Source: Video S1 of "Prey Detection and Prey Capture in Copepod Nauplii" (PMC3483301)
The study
The authors use high-speed video to describe how the nauplii (larvae) of three copepod species, Acartia tonsa, Oithona davisae and Temora longicornis, feed on motile single-celled prey. They track the body, the appendage tips and the prey frame by frame.

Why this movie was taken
It is the example for Acartia tonsa, captioned attack 7. Untreated nauplii from laboratory culture (about 0.21 to 0.23 mm long) swim in filtered seawater at 16 °C with the alga Rhodomonas salina (about 7 µm). Back-lit transmitted light, no fluorescent marker; the pink and teal tints and bands are not explained and carry no stated meaning. The paper names three appendage pairs: antennules (A1), antennae (A2) and mandibles (Md). Filmed at 2000 frames per second (0.5 ms apart), shown slowed 1:80; many frames in the file are repeats. No clock or scale bar is visible in the two frames seen. These frames differ in tint and view, so the file may hold more than one clip; this is unsure.

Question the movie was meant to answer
How do the nauplius, its appendages and a nearby prey cell move relative to each other during a feeding event?

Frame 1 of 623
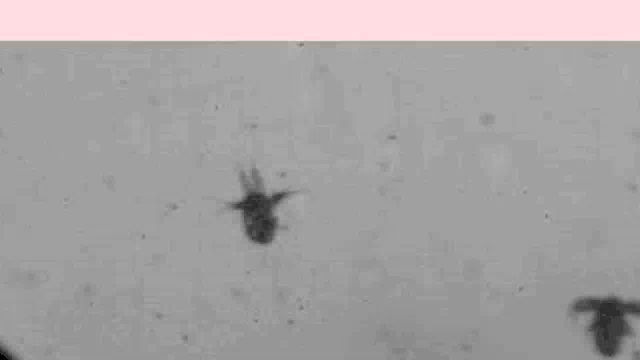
The animal is an *Acartia tonsa* nauplius, a larva with an unsegmented body and three pairs of muscle-driven, bristled limbs. The antennules carry sensory setae, while the antennae and mandibles supply much of the thrust and also handle food near the mouth. Work on this species shows that it is an ambush feeder: it hangs or sinks quietly between jumps and detects swimming prey remotely, probably through the small water disturbances they make. At about 0.2 mm long, the nauplius lives where viscosity dominates, so lunging straight at a 7 µm *Rhodomonas* cell would tend to push the cell away with the water around the body. The recording asks how limb strokes overcome this, by tracking body, limb tips and prey together.

Here the central nauplius holds its antennules forward, nearly parallel, with its antennae extended sideways, a cocked posture that fits waiting before a power stroke. The mandibles are hard to separate from the body. A single frame cannot show whether it is still. A second nauplius spreads its limbs nearby. Several small specks, including one beside the antennules, could be algae, but only movement or a response by the nauplius could identify the prey.

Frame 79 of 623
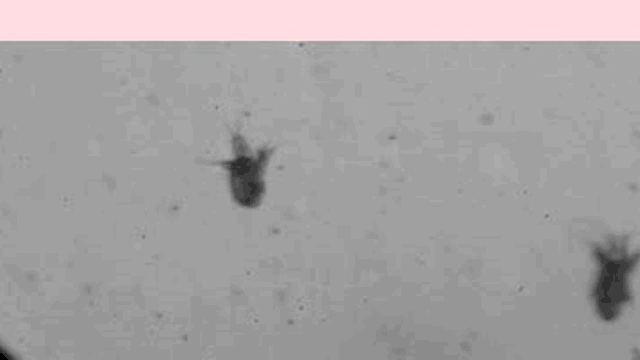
The waiting nauplius makes a jump. It first holds its cocked posture while its neighbour keeps stroking, which confirms that it was resting. Its antennae then sweep back while the antennules still point forward, and the antennules follow until the limbs are folded around the body. Staggering power strokes in this way probably prolongs thrust.

The body advances nearly one length, then slips back by about a third of that as the limbs swing forward again. Such backsliding is expected where viscosity dominates and inertia carries a small swimmer little. Net advance probably comes from bristled limbs spreading on the power stroke and folding on recovery, although the setae are not resolved. By the last frame the next power stroke is just beginning.

The likeliest target is a faint speck that lay about 0.7 body lengths beyond the antennule tips at the start. The jump closes on it and shifts it only about a tenth of a body length. As the limbs swing forward again, it moves ahead by about 0.3 body lengths, probably pushed by the water they carry, and now lies just beyond the antennule tips. This shows why a direct lunge would fail at this scale. Two other specks, one now beside the front of the body and one behind it, could also be algae, but neither lies on the animal's path. The neighbour's repeated strokes look like ordinary swimming.

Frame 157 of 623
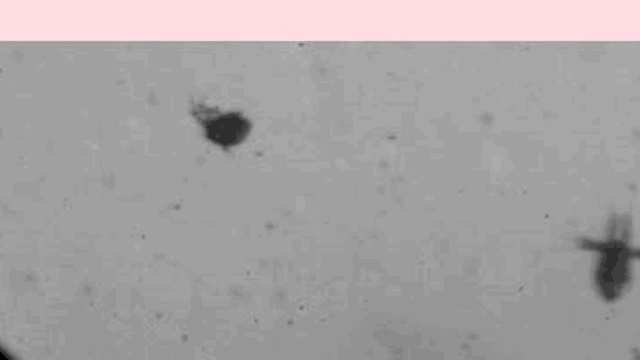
The nauplius makes a second jump that carries it past the cell ahead, and the cell is then drawn in to its limbs. The body advances nearly one length, then slips back by about a quarter of that. Only one antennule sweeps back, the one on the cell's side, while its partner stays forward. During this lopsided stroke the body begins turning away from that side, and within two more beats it has made about a quarter turn. The outline becomes shorter and rounder, so the body probably also tips out of the focal plane.

The speck meets the antennule tip, at least in projection, and moves back about 0.4 body lengths to lie beside the flank as the antennule sweeps. When the limbs swing forward it follows them toward the front of the body, and the next sweep brings it against the limb bases. It cannot be told apart after that and does not reappear beside the body. This fits the paper's account that *Acartia* jumps past prey and then pulls it toward the mouth with an intermittent feeding current. Capture is likely, but the dark body could simply be hiding the cell.

The limbs go on alternating between spread and gathered, with little net travel. A second speck, now behind the nauplius, also shifts about half a body length toward it, in and out with the strokes, while more distant specks barely move, so the strokes move water mainly close by. The neighbour finishes its recovery stroke and rests cocked.

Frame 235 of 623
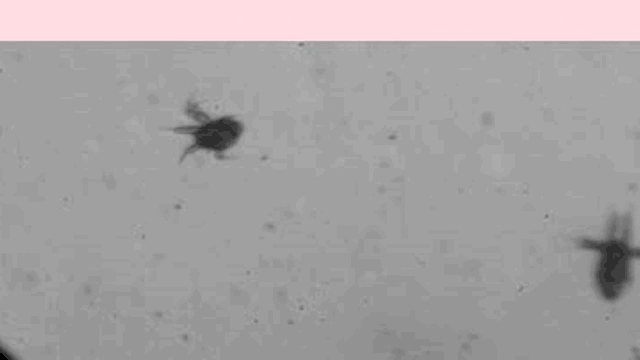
The nauplius goes on beating almost on the spot, which fits handling a captured cell or keeping a feeding current running. Its limbs spread and gather three times, each beat lasting about 26 to 28 frames. The antennules stay pointed forward, so the antennae and mandibles probably drive these beats without the antennule stroke used in the jumps.

With each spread the body shifts forward by roughly a fifth of its length, and most of this is lost as the limbs gather. Such near-cancellation is expected where viscosity dominates: unless the return stroke differs enough from the power stroke, water mostly sloshes to and fro. The cancellation is not complete, since the body ends about a tenth of its length ahead at matching points of the beat.

The trailing speck shifts slightly back as the limbs spread and forward as they gather, so it mostly reports the local flow. A fine process, probably setae of an antenna or mandible, reaches back toward it, closest on the first spread, but contact is not clear. The gap widens by nearly a fifth of a body length, so the beat is not gathering that cell. More distant specks and the resting neighbour barely move, so the disturbance stays local. The cell drawn in at the limb bases does not reappear.

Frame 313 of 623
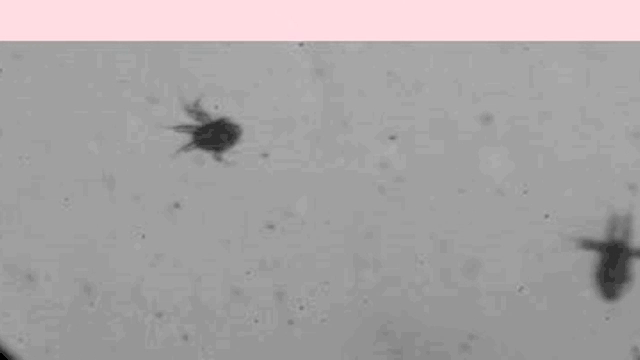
The nauplius keeps beating, but its beat slows: two full cycles now take about 36 frames each, against 26 to 28 before. The body eases forward when the limbs spread and slips back as they gather, by roughly a fifth to a quarter of its length each way. It still gains a little, ending about a tenth of its length ahead at matching points. The antennules stay forward, so the antennae and mandibles again seem to do the work. Slower beating could mean the animal is handling food rather than still trying to draw it in, but the mouth region is hidden.

The limbs do not simply retrace one posture. One limb, probably an antenna, is already swinging forward while the setae of the rear process, probably a mandible, still trail backward close to the body; that process then folds in under the body. At this scale, such a difference between the two half-strokes could make a beat non-reciprocal and leave the small net advance.

The trailing speck creeps sideways toward the line of the body by about 6% of a body length and falls a little farther behind, with no visible contact. The neighbour stays cocked and still.

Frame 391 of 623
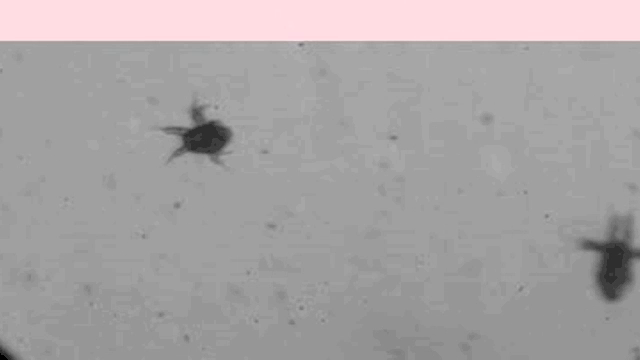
The beat goes on slowly, at about 36 to 40 frames per cycle, and keeps easing the nauplius forward. On each of two cycles the body moves forward as the antenna rakes back, then slips back less as the antenna swings forward again. At matching points in the beat it gains about 13% of a body length over the interval. This continues the earlier drift of roughly 5% per beat, so it is no change of gait, only the small residue left when two nearly opposite strokes do not quite cancel.

Nearly all of the widening of the gap behind it comes from the nauplius. The trailing speck keeps its distance along the track and creeps sideways toward the body line by only about 5% of a body length. The beat thus gives some net thrust but no visible pull on this speck, which argues that it is a bystander rather than the prey. It could also lie outside the feeding current's plane or reach.

A speck beside the raised antenna stays put as the limb sweeps near, so it probably lies at another depth. The rear process, probably a mandible, still reaches backward without clear contact. The neighbour stays cocked.

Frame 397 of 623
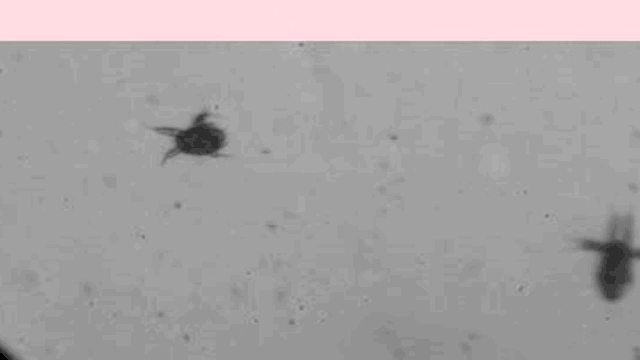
The nauplius is in the propulsive part of one beat. The limb raised from its flank rakes back and in while the limb on the opposite rear side sweeps back too, its spread branches closing into a thin line along the body. As they push water rearward, the body advances about 13% of its length and turns slightly. The antennules move with the body rather than stroking.

The two sweeping limbs move together and, at the start, sit on opposite sides of the body axis, so they could be a pair; whether the rear one is a mandible or an antenna stays open because the limbs overlap.

The trailing speck hardly moves as the gap widens, so this stroke moves the nauplius without visibly pulling that speck. The recovery stroke may reverse some of the advance. The speck near the raised limb also stays put, and the neighbour remains cocked.

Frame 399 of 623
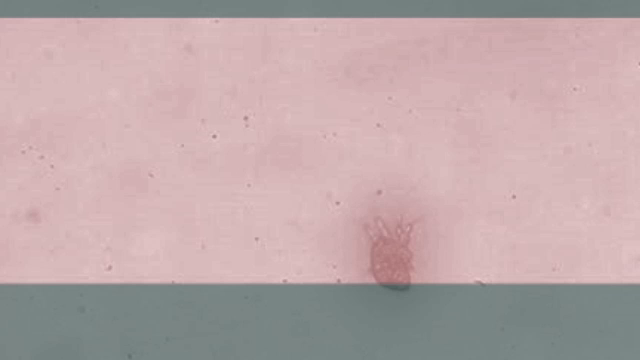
The recording cuts to another view here, so the nauplius did not travel or change posture between these frames. The neighbour and the speck field are replaced as well. The first sequence therefore ends with the beat still running and without the cell drawn in earlier coming back into view; swallowing was never visible.

In the new view, a lone nauplius holds several limbs or limb branches gathered forward in a slightly splayed fan. This fits either a cocked rest or the end of a recovery stroke, with the limbs placed for a backward power stroke, but one still frame cannot separate the two. The two slender shafts side by side are probably the antennules, and the finer cluster beside them branches of an antenna.

One speck lies roughly 0.4 body lengths beyond the limb tips, and another lies ahead and to one side. Either could be *Rhodomonas* close enough to be sensed, but only its motion, or a response by the nauplius, would show that. Whether this is another nauplius, or another view or time of the same attack, is unknown.

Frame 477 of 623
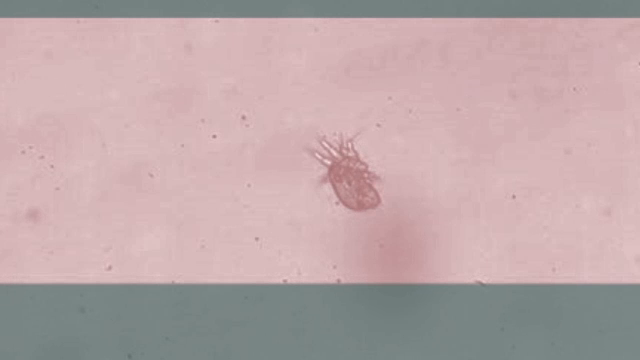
This nauplius performs the clearest attack so far: two jumps take it past the cell ahead, and a few beats then draw the cell in from behind and to one side. In the first jump all visible limbs sweep back, antennules included, and the body advances about 0.7 lengths. An antennule bends close past the cell, which shifts back beside the front of the body. As the limbs swing forward the body slips back about a fifth of a length and the cell is carried ahead again, beyond the limb tips. A second stroke follows with the antennules held forward. It drives the body another 0.8 lengths, and the cell slides along the flank to end behind and to one side. The diffuse patch left behind is an imaging remnant, not a wake.

The limbs then beat, one antennule joining once, arching over a notch on the cell's side that is probably the ventral mouth region. Over these beats the cell moves about half a body length inward while neighbouring specks stay put, so a local feeding current is the likely cause. It comes to lie against the rear ventral edge and remains visible there through further beats. Finally a limb near the mouth, probably a mandible, reaches back to it, and cell and limb can no longer be told apart. The cell has probably been seized, but ingestion is not visible and the limb could be hiding it.

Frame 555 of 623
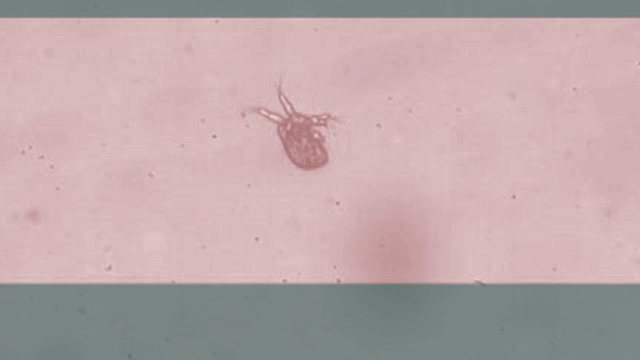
The nauplius leaves the feeding site with another jump, using its antennules again. Their forward shafts bend back and disappear as the limbs curl around the front and side of the body, which advances about three-quarters of its length. The antennules then return to pointing forward and the body slips back by about a fifth of its length, as expected for a recovery stroke under viscous drag.

Five quick, smaller beats follow, each about 12 to 14 frames long. The antennules stay forward and spread apart while a limb beside the notch, probably an antenna, repeatedly rises and sweeps outward over the presumed mouth region, with a shorter limb behind it, probably a mandible, working closer in. The body rocks forward and back with each beat and gains only about a quarter of its length overall. Such regular beats with little travel fit handling of food or a feeding current better than a dash away, though slow swimming is not excluded.

The cell cannot be distinguished after the mandible reaches it, and none appears where it was last seen, which modestly strengthens the case for capture, though swallowing remains unseen and the cell may have left focus. The speck beside the rear stays put as the nauplius departs, so it was not the captured cell. An antennule tip now reaches a speck ahead, but this may be mere overlap in depth, and no new attack is evident.

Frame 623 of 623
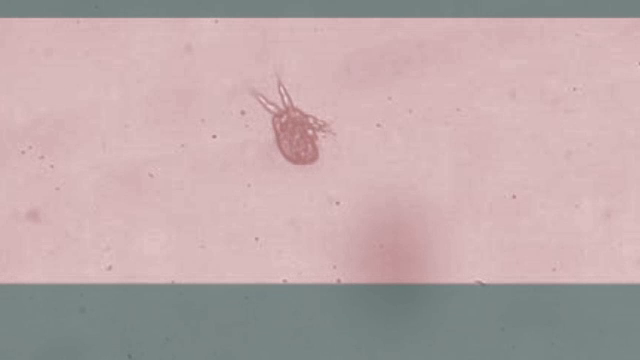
The nauplius goes on beating almost on the spot, and its beat slows: three cycles now take about 16 to 20 frames each, against 12 to 14 before. The limb beside the notch, probably an antenna, unfolds outward and sweeps back over the presumed mouth region each time. The body advances by about a fifth of its length or slightly more as the limb sweeps back and loses most of that as it rises again, the partial cancellation expected where viscosity dominates. The net gain is only about a fifth of its length over the whole interval, which favours food handling or a feeding current over swimming. The antennules draw closer together and stay forward without a power stroke.

The speck at the antennule tip stays put as the antennule moves away, so there is no sign of a second attack.

The sequence ends with the limbs still working and no cell visible at the notch. The earlier pass and inward draw make capture likely, but the beating may be handling the cell, clearing the setae or moving water, and swallowing remains unseen.

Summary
*Acartia* nauplii wait with limbs cocked, then use bristled limbs both to jump and to move water locally. Viscosity dominates at their size, so only differences between power and recovery strokes give net motion. I use frame numbers because elapsed time is uncertain, and beat lengths should be compared only within a view.

In the first view, a resting nauplius (frame 1) jumped nearly one body length toward a faint speck ahead of it, and slipped back about a third of that by 79. A second jump of about one length, to 97, took it past the speck, with only one antennule stroking and the body starting to turn. The speck moved back along the flank, followed the limbs forward, and merged with the limb bases at about 117–123. The nauplius then beat almost on the spot to 397, gaining about 5% of its length per beat, while another speck behind it was not drawn in.

From the cut at 399, a lone nauplius, not necessarily the same animal, made two jumps (about 409–421 and 433–439) past a cell. The cell then moved in to the ventral edge by 467–475 and merged with a limb at 477. The animal jumped again, then kept beating to 623. Capture is likely in both views, but swallowing was not seen.

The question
The movie answers it in large part. Both views show the same sequence: a first jump toward the cell, a recovery stroke that carries the cell ahead again, a second stroke that passes it, and later limb strokes that bring it to the limbs while distant specks stay put. This fits jumping past prey, then drawing it in with a local feeding current. The second view is clearest: the body advanced about 1.3 lengths by 439, and the cell then moved about half a length inward by 475.

In the first view the speck is faint and the body is a dark silhouette, so its end is less certain. Hidden depth and overlapping limbs prevent certain limb assignments or proof of contact and ingestion.

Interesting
1. Antennule use varied from stroke to stroke. They stroked in the first jump of each attack and in the exit jump; only one stroked in the first view's second jump, as the body turned away from that side; they stayed forward in the second view's second jump and in most beats. The nauplius may recruit each antennule separately, perhaps to steer. I am fairly sure of the pattern, but not the purpose. Scoring left and right antennules against turning angle across attacks, escapes and ordinary jumps would test it.

2. Beats slowed after the cell could no longer be seen: from about 24–28 to 36–40 frames in the first view, and from 12–14 to 16–20 in the second. This might mark a switch from drawing prey in to handling it, or simply a running down of activity. Confidence is high for the count and low for the cause. Comparing beat timing after captures and after misses would test it.

3. In both views the cell met an antennule in projection before being passed, and was carried ahead by the recovery stroke. Setal contact or near-field flow might refine prey location, but depth is unknown. Confidence is low. Three-dimensional tracking and trials with chosen setae removed would help, with sham-treated controls.

